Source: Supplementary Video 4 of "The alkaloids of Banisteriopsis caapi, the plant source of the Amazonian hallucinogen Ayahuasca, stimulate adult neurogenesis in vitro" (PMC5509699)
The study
The authors take neural stem cells from two brain regions of adult C57BL/6 mice, the subventricular zone and the subgranular zone of the hippocampus, grow them as floating balls called neurospheres, and test four β-carbolines (harmol, harmine, harmaline, tetrahydroharmine) on them.

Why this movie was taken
It belongs to the migration assay, with one movie per condition (basal and each compound). This one is the harmaline condition; the compounds were used at 1 µM. Single spheres were picked and plated in 8-well slides without added growth factors. Imaging is phase contrast with a 4x objective, with no fluorescent marker; one field is shown. Which brain region this sphere came from is not stated. The methods give one image every 60 min, 48–72 h of culture and playback at 5 frames per second; the file has 30 frames, so the exact time span is unsure. No clock or scale bar is visible.

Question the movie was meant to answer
How do the cells of a plated neurosphere behave over time with harmaline, and where are they relative to the edge of the sphere?

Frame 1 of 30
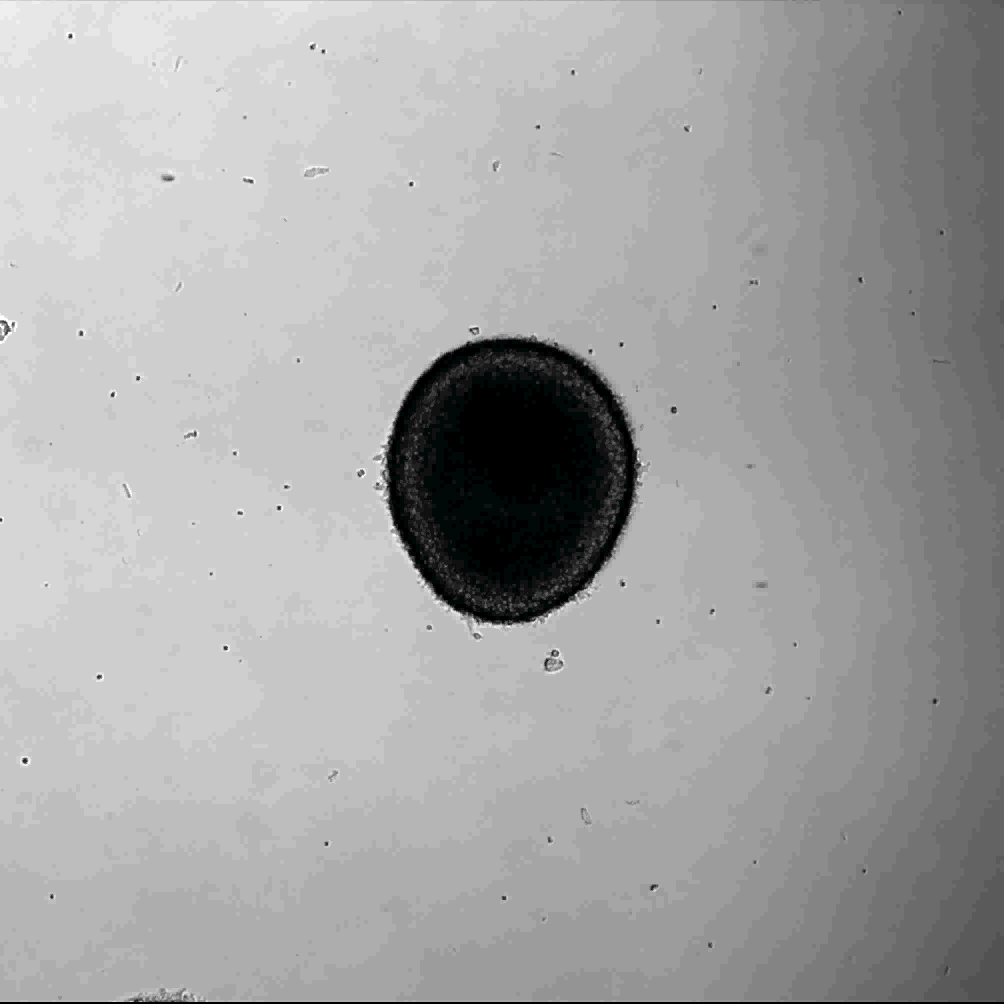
This neurosphere is a ball of neural stem cells and their progeny, probably held together by cadherin junctions and matrix the cells secrete. In other neurosphere cultures, EGF and FGF2 keep such cells dividing. Once the growth factors are withdrawn and the sphere settles on an adhesive surface, outer cells grip it through integrins, extend processes and crawl outward, while many leave the cycle and begin to become neurons or glia. The assay asks how far and in what form cells leave this ball with harmaline present. Harmaline is a known reversible inhibitor of monoamine oxidase A, but its target in these cells cannot be read from this movie, and any effect needs the basal movie for comparison.

For now the cells are still almost all packed in one compact, slightly oval mass, so thick that little light passes through its core. Its border is sharp, but a short, uneven fringe surrounds it, with small bumps and a few fine projections. These are probably surface cells rounding up or starting to attach, although loosely stuck dead cells would look similar. The surrounding substrate has no migrating halo, only scattered particles and a few rounded bodies, so this is a good starting edge against which to judge outgrowth.

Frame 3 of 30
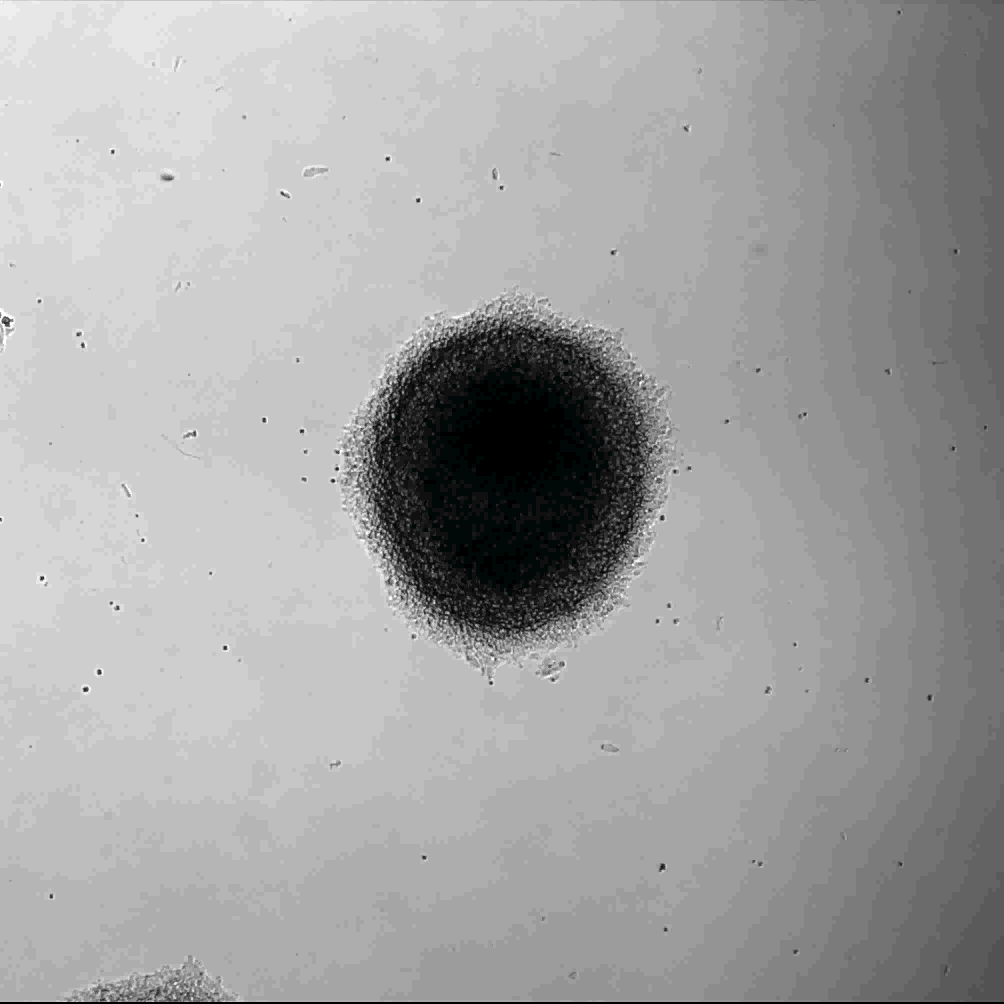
The neurosphere has gripped the substrate and begun to spread, its outer cells moving out on all sides while still touching one another. The thin fringe first becomes a ragged border of small cells and short projections, then a continuous collar several cells wide. This favours the earlier reading that the fringe was attaching cells rather than dead ones. The collar probably forms as integrin adhesions and actin-driven protrusion pull cells outward, while cell-cell contacts keep them in a sheet.

The ball is also flattening: its sharp refractive rim fades and individual cells become visible in the thinner periphery, although the core remains opaque. Its footprint grows by more than half in two frames, probably too fast for division alone, so cells are mostly being redistributed. Almost none has yet travelled alone beyond the collar. A second aggregate at the field's lower edge is spreading too, so this is not peculiar to one sphere, but harmaline's contribution still cannot be judged without the basal movie.

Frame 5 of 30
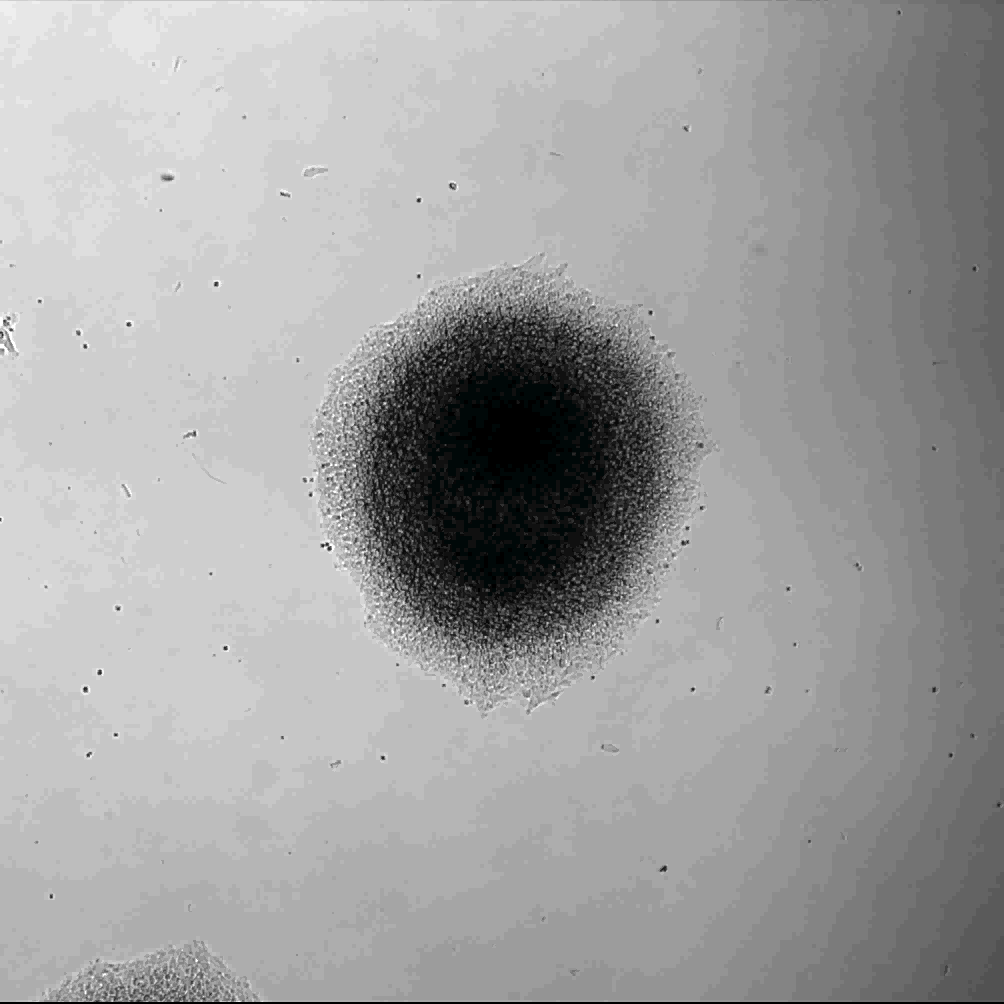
The neurosphere keeps emptying outward as a connected sheet: its footprint grows by nearly 40%, at a fairly steady pace over both frame steps. The advance is still too fast for division alone. Cells from the upper layers are probably sliding down and outward as the rim pulls away, because the ball's once distinct inner border dissolves into a gradual slope from thin margin to a smaller, still opaque core.

The margin itself is becoming more polarised. Pointed, elongated protrusions now reach past the sheet at several places, probably leader-like cells or radial-glia-like processes gripping fresh substrate, though phase contrast cannot identify the cell type. Just outside the ball, a small cell cluster that looked separate is joined by the advancing sheet and becomes part of its scalloped front, so cells can re-establish contact during outgrowth.

Almost no cell has clearly broken away, so migration remains collective. The neighbouring aggregate advances in the same way.

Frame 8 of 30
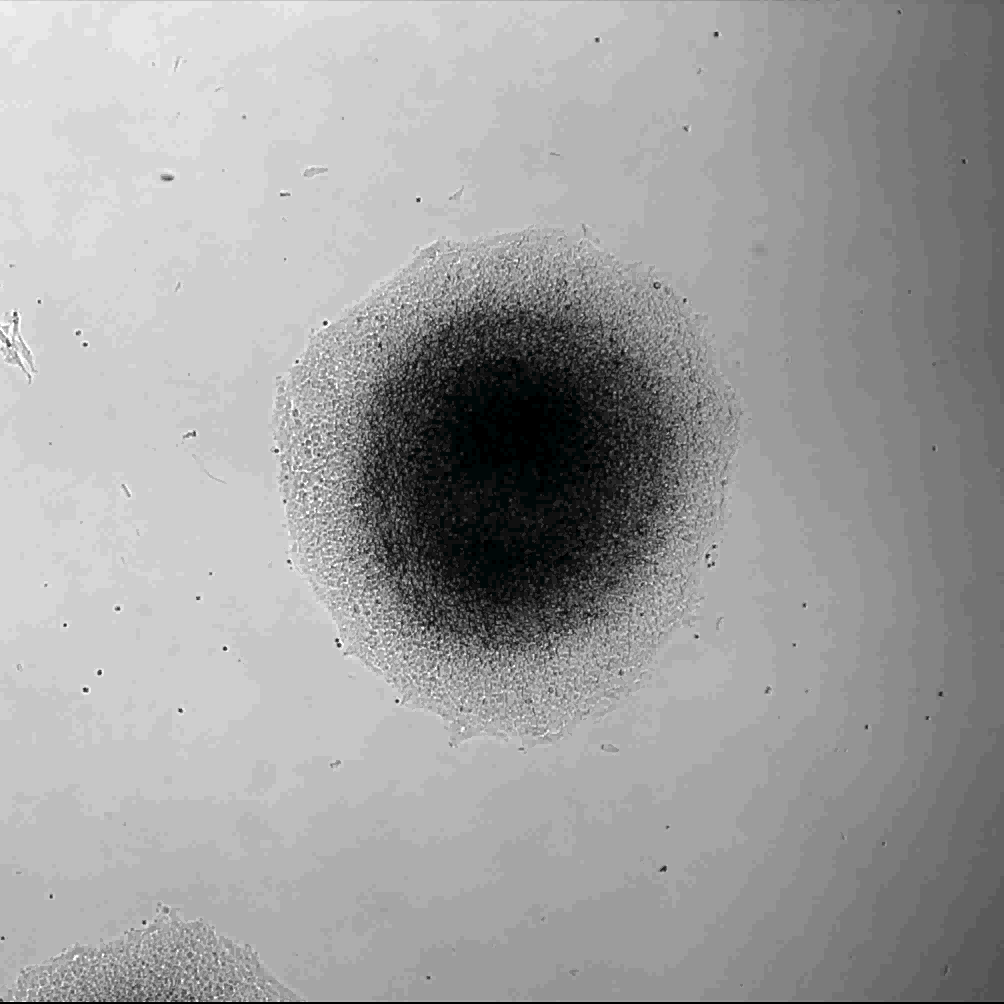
The neurosphere keeps feeding a flat, connected sheet, but more slowly: its footprint grows by nearly 40% over three frames, about what the previous two frames brought. The collar broadens and thins while the opaque core does not narrow; its shaded shoulder even widens slightly. The mound is therefore probably still slumping, with descending cells and flattening rim cells supplying the new area and division a possible minor contributor. Larger, individually outlined cells in parts of the collar fit such spreading.

Much of the front is now smoother and very thin, and many small points are overtaken by the sheet, so these look like transient probing. A pair of points is different: it moves outward with the rim through the whole interval, with a taut, inward-curving bay between its tips. One of them lies where the small cell cluster was absorbed. This would fit a few lasting leader-like sites pulling on an edge that neighbour contacts otherwise keep even. Almost no cell breaks away.

Isolated cells can spread too: a rounded body above the sphere becomes flattened and angular, and a small group far to its side elongates. Being attached to the sphere is thus not required for adhesion here. The neighbouring aggregate also keeps advancing.

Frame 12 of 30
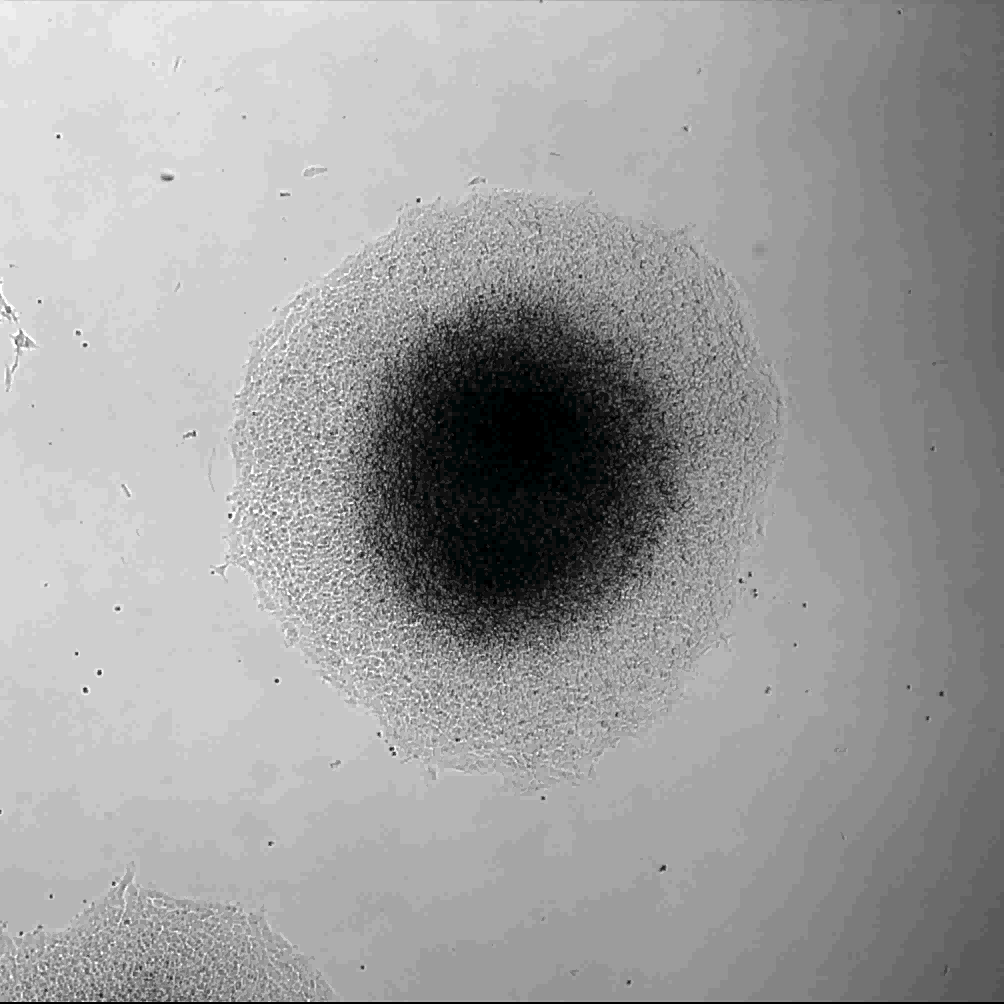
The neurosphere keeps spreading as one connected sheet. Its footprint grows by nearly 40% over four frames, and the edge advances almost as fast as in the previous interval, so the earlier slowing has levelled off into a steady crawl. The opaque core hardly narrows while the collar widens on every side. It probably still acts as a reservoir, thinning in height as cells descend, although light cannot resolve its depth.

Behind the front, the collar resolves into a closely packed cobblestone of individual cells with no obvious gaps, as expected if contacts hold while cells spread into a thin layer. Small loose particles at the rim are carried outward with it, which fits a front that pushes or drags what it touches.

The lone cell that had flattened above the sphere first lengthens and is then reached by the sheet, lying against its edge by frame 12. The sheet is thus recruiting a cell here, not losing one, and only short points otherwise break the outline, so escape remains rare. The neighbouring aggregate advances behind a longer pointed projection, showing that leader-like extensions can last several frames here. The isolated group far to the side becomes more branched, so lone cells also keep remodelling.

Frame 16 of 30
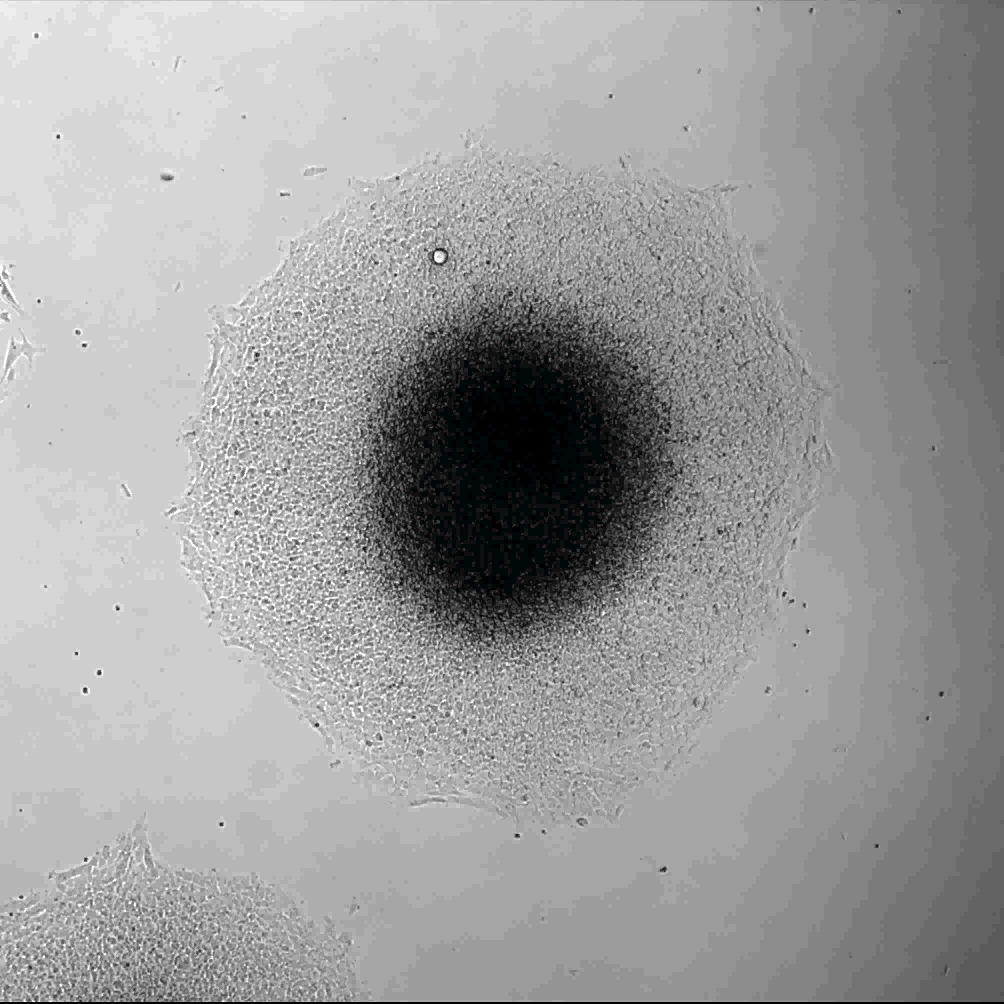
The neurosphere's sheet keeps advancing steadily in all directions, but its margin is now under visible strain. Short points spaced around the rim are joined by inward-curving edges, and elongated cells lie along parts of the border. This would fit a few strongly gripping cells pulling forward while contractile actin, passed on through cell-cell junctions, holds the edge between them taut. Individual points may be transient, but leader-like sites keep returning.

The footprint grows by about 30% while the opaque core shrinks only slightly, so descent from the mound and flattening probably still supply the collar. It stays continuous, and nearly all cells remain attached.

A refractile sphere appears within the collar and swells over several frames. It persists too long for ordinary mitotic rounding; a swollen, dying cell or a bubble is possible. In the neighbouring aggregate, the projection broadens into a tent of elongated cells, suggesting that followers are joining its leaders.

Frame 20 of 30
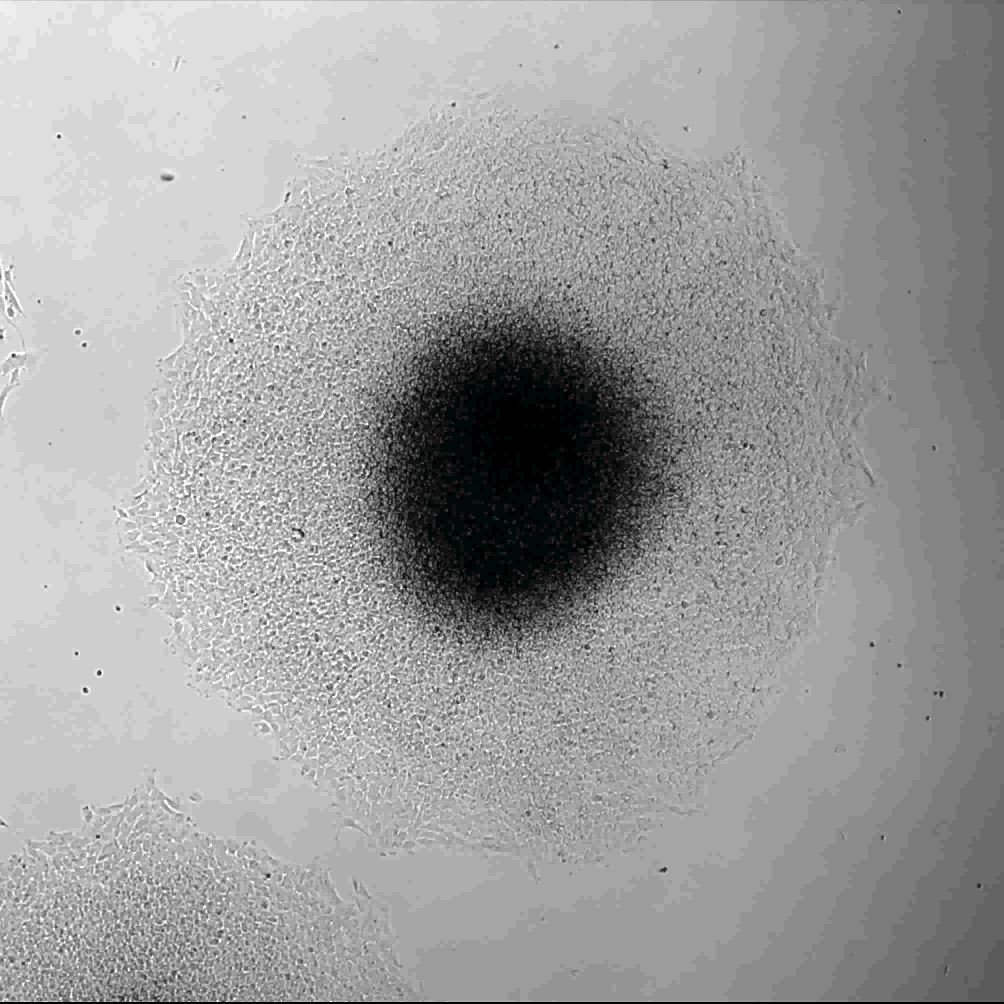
The neurosphere keeps expanding as a connected sheet, its footprint growing by a little under 30%, so the edge has not yet slowed clearly. The opaque core narrows only slightly, so descending cells and thinning of the collar probably still provide most of the new area. Near the margin, cells look larger and less tightly packed, which would fit greater spreading as the distance from the mound increases.

The rim becomes more ragged. Elongated cells and short points gather in several places, with bays between them, so traction is probably shared among small leader groups. Most cells still touch the sheet, and long-distance escape remains rare.

The refractile sphere collapses between frames 17 and 18 into a small granular patch at the same place, which is gone by frame 19, and the collar closes over the site without a visible hole. This remnant favours a swollen, dying cell that burst over a bubble or a dividing cell, though a marker of death would be needed to settle it.

The neighbouring aggregate's pointed group widens and more elongated cells line its flank. The gap between the two sheets narrows, but they have not met, so contact inhibition cannot yet be judged.

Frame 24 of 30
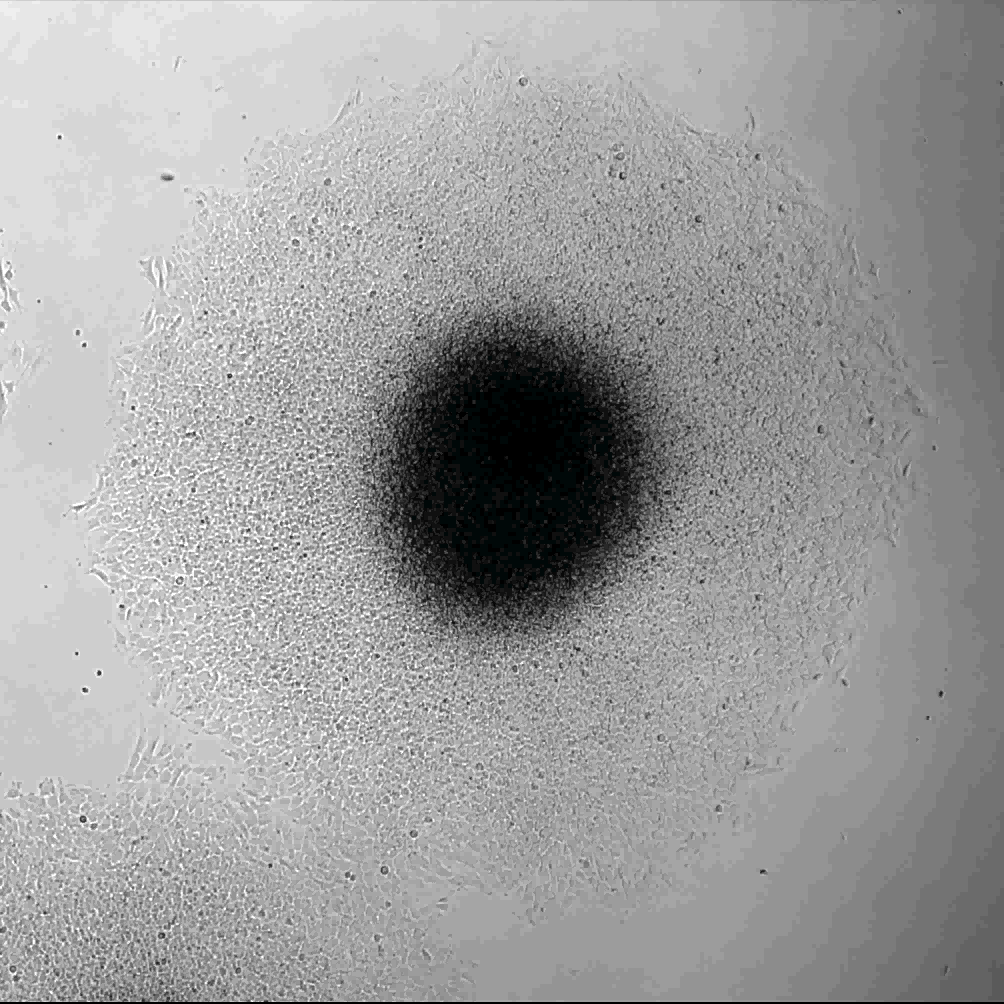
The neurosphere's sheet has met that of its neighbour, and the two have joined into one cell layer. Cells first touch across the narrowest part of the gap around frame 22, and contact then widens to both sides. By frame 24 the former boundary is hard to trace, with elongated cells in the notches still open at either end. Neither front visibly recoils or piles into a dense ridge, which would fit contact-limited protrusion and new adhesions between similar cells, though some overlap or mixing of cells cannot be excluded at this magnification.

Elsewhere the free rim keeps crawling outward at a similar pace, adding roughly a quarter to the footprint, so any inhibition by contact is local. The opaque core barely narrows, consistent with the continuing supply proposed earlier. A few more rounded cells stand out in the collar; division or death could produce them, and neither can be confirmed here. Leader-like points persist, but nearly all cells still travel within the sheet.

